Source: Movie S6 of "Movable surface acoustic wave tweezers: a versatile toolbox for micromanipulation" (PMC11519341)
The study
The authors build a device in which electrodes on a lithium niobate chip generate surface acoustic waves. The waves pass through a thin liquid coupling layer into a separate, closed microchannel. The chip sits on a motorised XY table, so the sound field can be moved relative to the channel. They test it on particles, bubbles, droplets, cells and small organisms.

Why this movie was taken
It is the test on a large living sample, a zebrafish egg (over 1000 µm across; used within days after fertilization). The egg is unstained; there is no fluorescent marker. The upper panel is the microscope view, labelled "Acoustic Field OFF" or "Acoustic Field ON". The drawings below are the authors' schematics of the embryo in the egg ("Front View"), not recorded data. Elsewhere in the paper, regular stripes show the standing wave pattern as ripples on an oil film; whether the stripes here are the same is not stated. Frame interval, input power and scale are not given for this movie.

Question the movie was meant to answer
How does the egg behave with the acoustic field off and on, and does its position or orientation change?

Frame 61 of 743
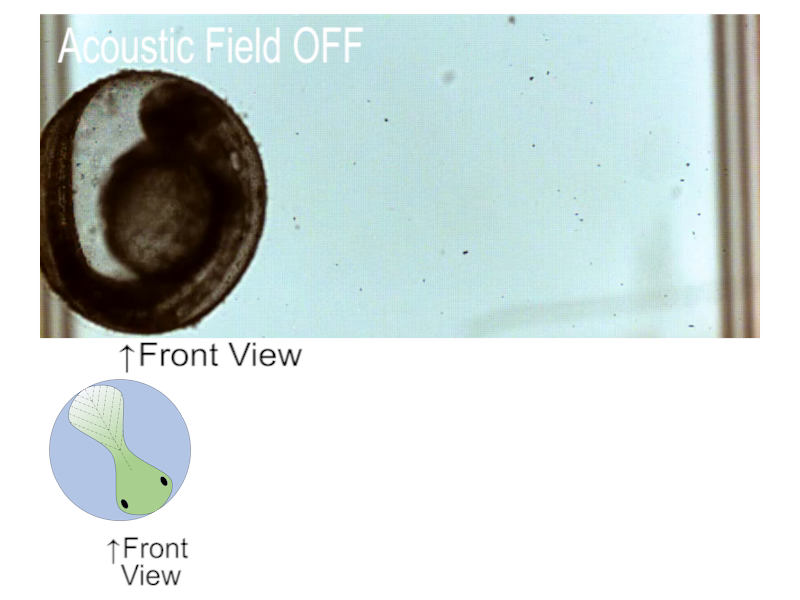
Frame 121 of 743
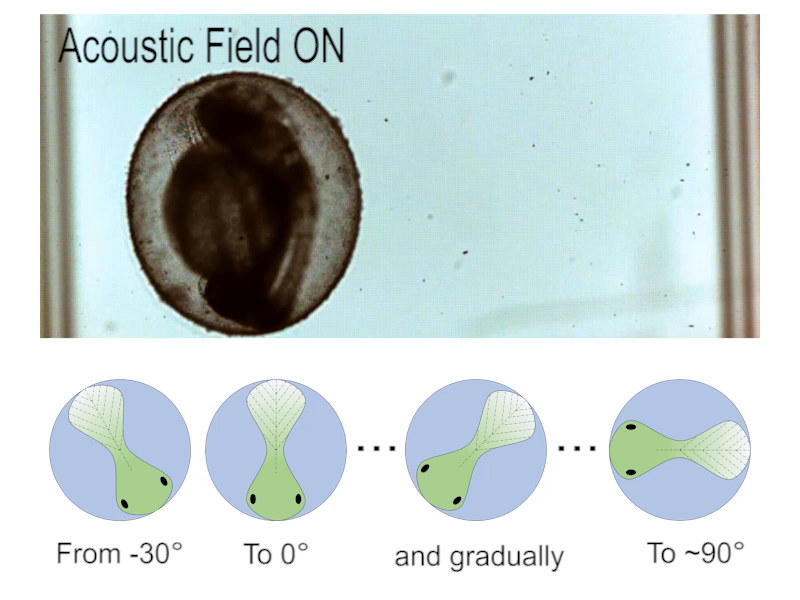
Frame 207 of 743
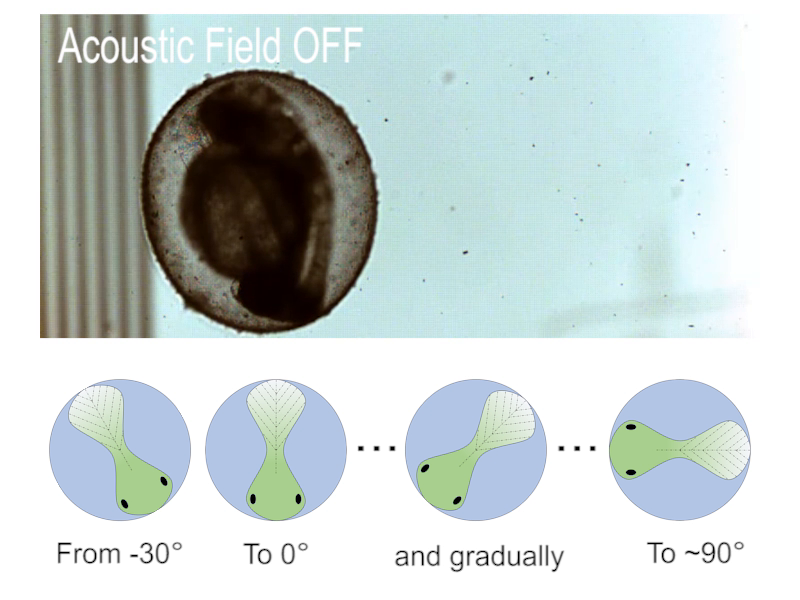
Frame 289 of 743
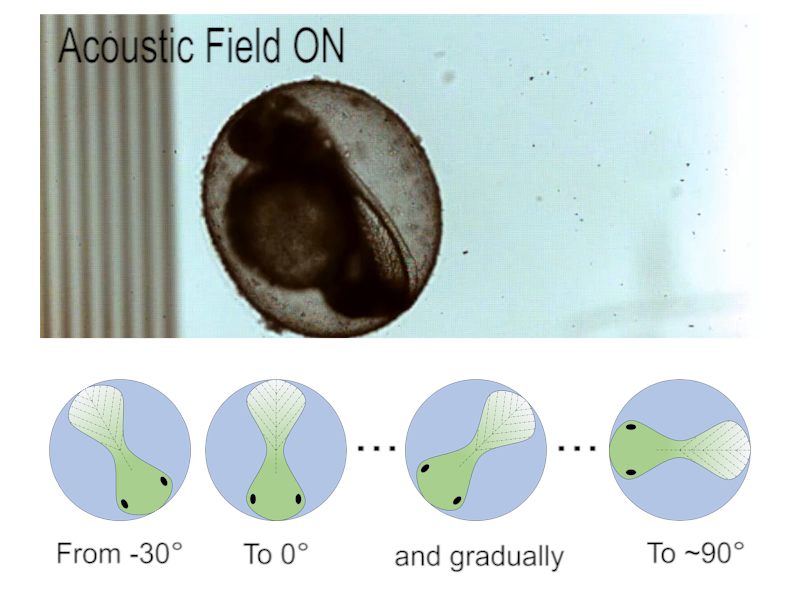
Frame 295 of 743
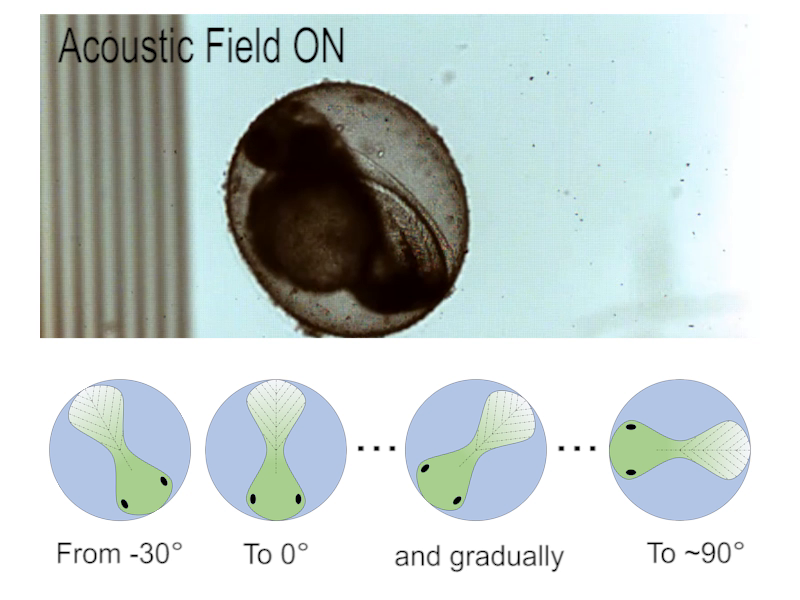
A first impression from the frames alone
A free speck moves with the sound, so it is a flow tracer the notes missed. The notes treat the specks as still and possibly stuck. In the close-ups one faint speck follows a smooth path. It is nearly still at 61-80 (OFF). It then runs away from the electrodes through 99, 119, 121 and 138 as the field comes on, and is about still at 138-177 (OFF). It creeps back at 197-236 (OFF), then runs forward again at 255, 275, 289, 295 and 297 (ON). By 333-383 (OFF) it has stopped near the crop edge. During each push it outpaces the egg's leading rim by very roughly 1.4-1.7 times, so it is not simply pushed by contact. The sharp specks keep their places even after the egg rolls over them, so they are probably fixed to a wall or the optics and cannot argue against flow. This favours fluid moving away from the source during sound, either streaming or flow displaced by the egg. Direct acoustic force on the particle is also possible.

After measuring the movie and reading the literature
Drifting specks reveal sound-driven flow around the egg
Loose specks in the water run away from the electrodes during each of four sound pulses, mostly faster than the egg, which fits a sound-driven current that the authors' supplement already describes.

Three tests that would settle the mechanism cannot be run here: the same field without an egg, beads of known size and depth, and a calibrated frame rate. What is seen is motion; the cause is inferred, from one egg in one movie.

When the sound is switched on, a zebrafish egg rolls away from the electrodes. The first reader noticed one faint speck ahead that also moves. The pixels confirm it. Followed from frame 61 to 445, it is nearly still before the sound and then advances 189, 167 and 156 px in three pushes while the egg's rim advances 133, 124 and 71 px. The gap widens from 33 to 177 px, so it is not pushed by contact. Sharp specks stay within 0.3 px while electrodes move beneath them, so they belong to the glass or optics.

Other specks do the same. My first count assumed forward motion, so I repeated it without that assumption: 26 of 26 tracks ran forward in the pushes, 18 of 20 ahead of the egg were faster than it, and 5 of 6 more than 150 px ahead were too. Specks behind the egg also ran forward. Water displaced by the egg should be slower than the egg, so streaming is the best reading (about 80%).

Some results count against it. In the first push one distant speck was slower than the egg and one stood still. Higher-contrast specks ran faster in that push (rho 0.79, n 7), which would suit a direct force on particles (about 15%), although pushes 2 and 3 did not repeat it. Slow forward creep of about 0.5-0.7 px/frame persists in two silent stretches. The label reads ON at about 461-498 while egg and nearby specks drift back.

One part of the first reading needs correcting: this speck's backward creep coincides with movement of the electrode stage, not with the sound stopping. In the last silent stretch 9 of 9 tracks moved back with the egg, soon after a stage move, and the two causes cannot be separated.

The explanation is not new. Supplementary Note 5 says a travelling wave drives streaming in an open water film and drags the egg. The graphical abstract shows the egg's rotation without flow; Fig. S8 could not be opened. Streaming-driven rotation of zebrafish larvae was already published. What remains is modest tracer evidence, and an undecided hint about flow beyond the egg.

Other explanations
1) Flow displaced by the egg: about 5% as main cause. For: correlation 0.88; one far speck stood still in push 1. Against: displaced water should be slower than the egg and fade with distance (textbook estimate 0.05-0.6 of egg speed at 200 px), but 5 of 6 tracks beyond 150 px beat the egg and upstream specks also run forward.
2) Direct radiation force on particles: about 15%. For: authors invoke scattering force on the egg; contrast-speed relation in push 1 (rho 0.79, p 0.04). Against: not repeated in pushes 2-3, and width gives no positive relation. Contrast and width are weak proxies for size because of defocus.
3) Tracking confusion or camera drift: under 2%. Forward-biased linking was a real flaw, but neutral and backward starts give the same direction; fixed specks do not move.
4) Stage motion: rejected for onsets at 91, 249 and 393, when electrodes are still. Likely cause of S1's creep-back; may add to the burst at 289-299.
5) Background drift or convection: present at about 0.5-0.7 px/frame in OFF, too slow for the 2.6-4 px/frame medians in pushes 1-3.

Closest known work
PMC11519341 (source; passages and supplement opened): same, streaming in the water film along the beam pushes the egg; differs, asserted without tracer data in the passages read, and called weaker on the far side.
PMC7892888 (passages opened; nearest outside paper): same, electrode-driven leaky waves make streaming whose drag rotates zebrafish larvae, with an observed flow pattern matched to simulation; differs, larvae trapped in a vortex, not an egg rolled by a travelling wave.
PMC9221473 and PMC9077511 (search abstracts only): SAW streaming and particle drag in droplets or channels, no egg.
Left as new: only tracer evidence, in one movie, for a flow already stated.

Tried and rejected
First egg mask leaked into stripes; replaced by a leading-arc circle fit, still approximate. First tracker swamped by stripes; restricted to open water. Forward-biased linking in a check was checked with neutral and backward starts. My first claim that speed does not depend on contrast was withdrawn for push 1. My first claim that backflow is only stage-driven was narrowed: it holds for S1's two creep-backs, but in OFF 503-535 9 of 9 tracks moved back, with the egg, after the stage move at about 483-497 had ended; sound-off relaxation and residual stage flow cannot be separated there. OFF 361-391 upstream 'tracks' at about 0.5 px/frame lie over the stripes, may be stripe artefacts and were not used. Electrode-edge values before frame 93 in a check are detection errors.

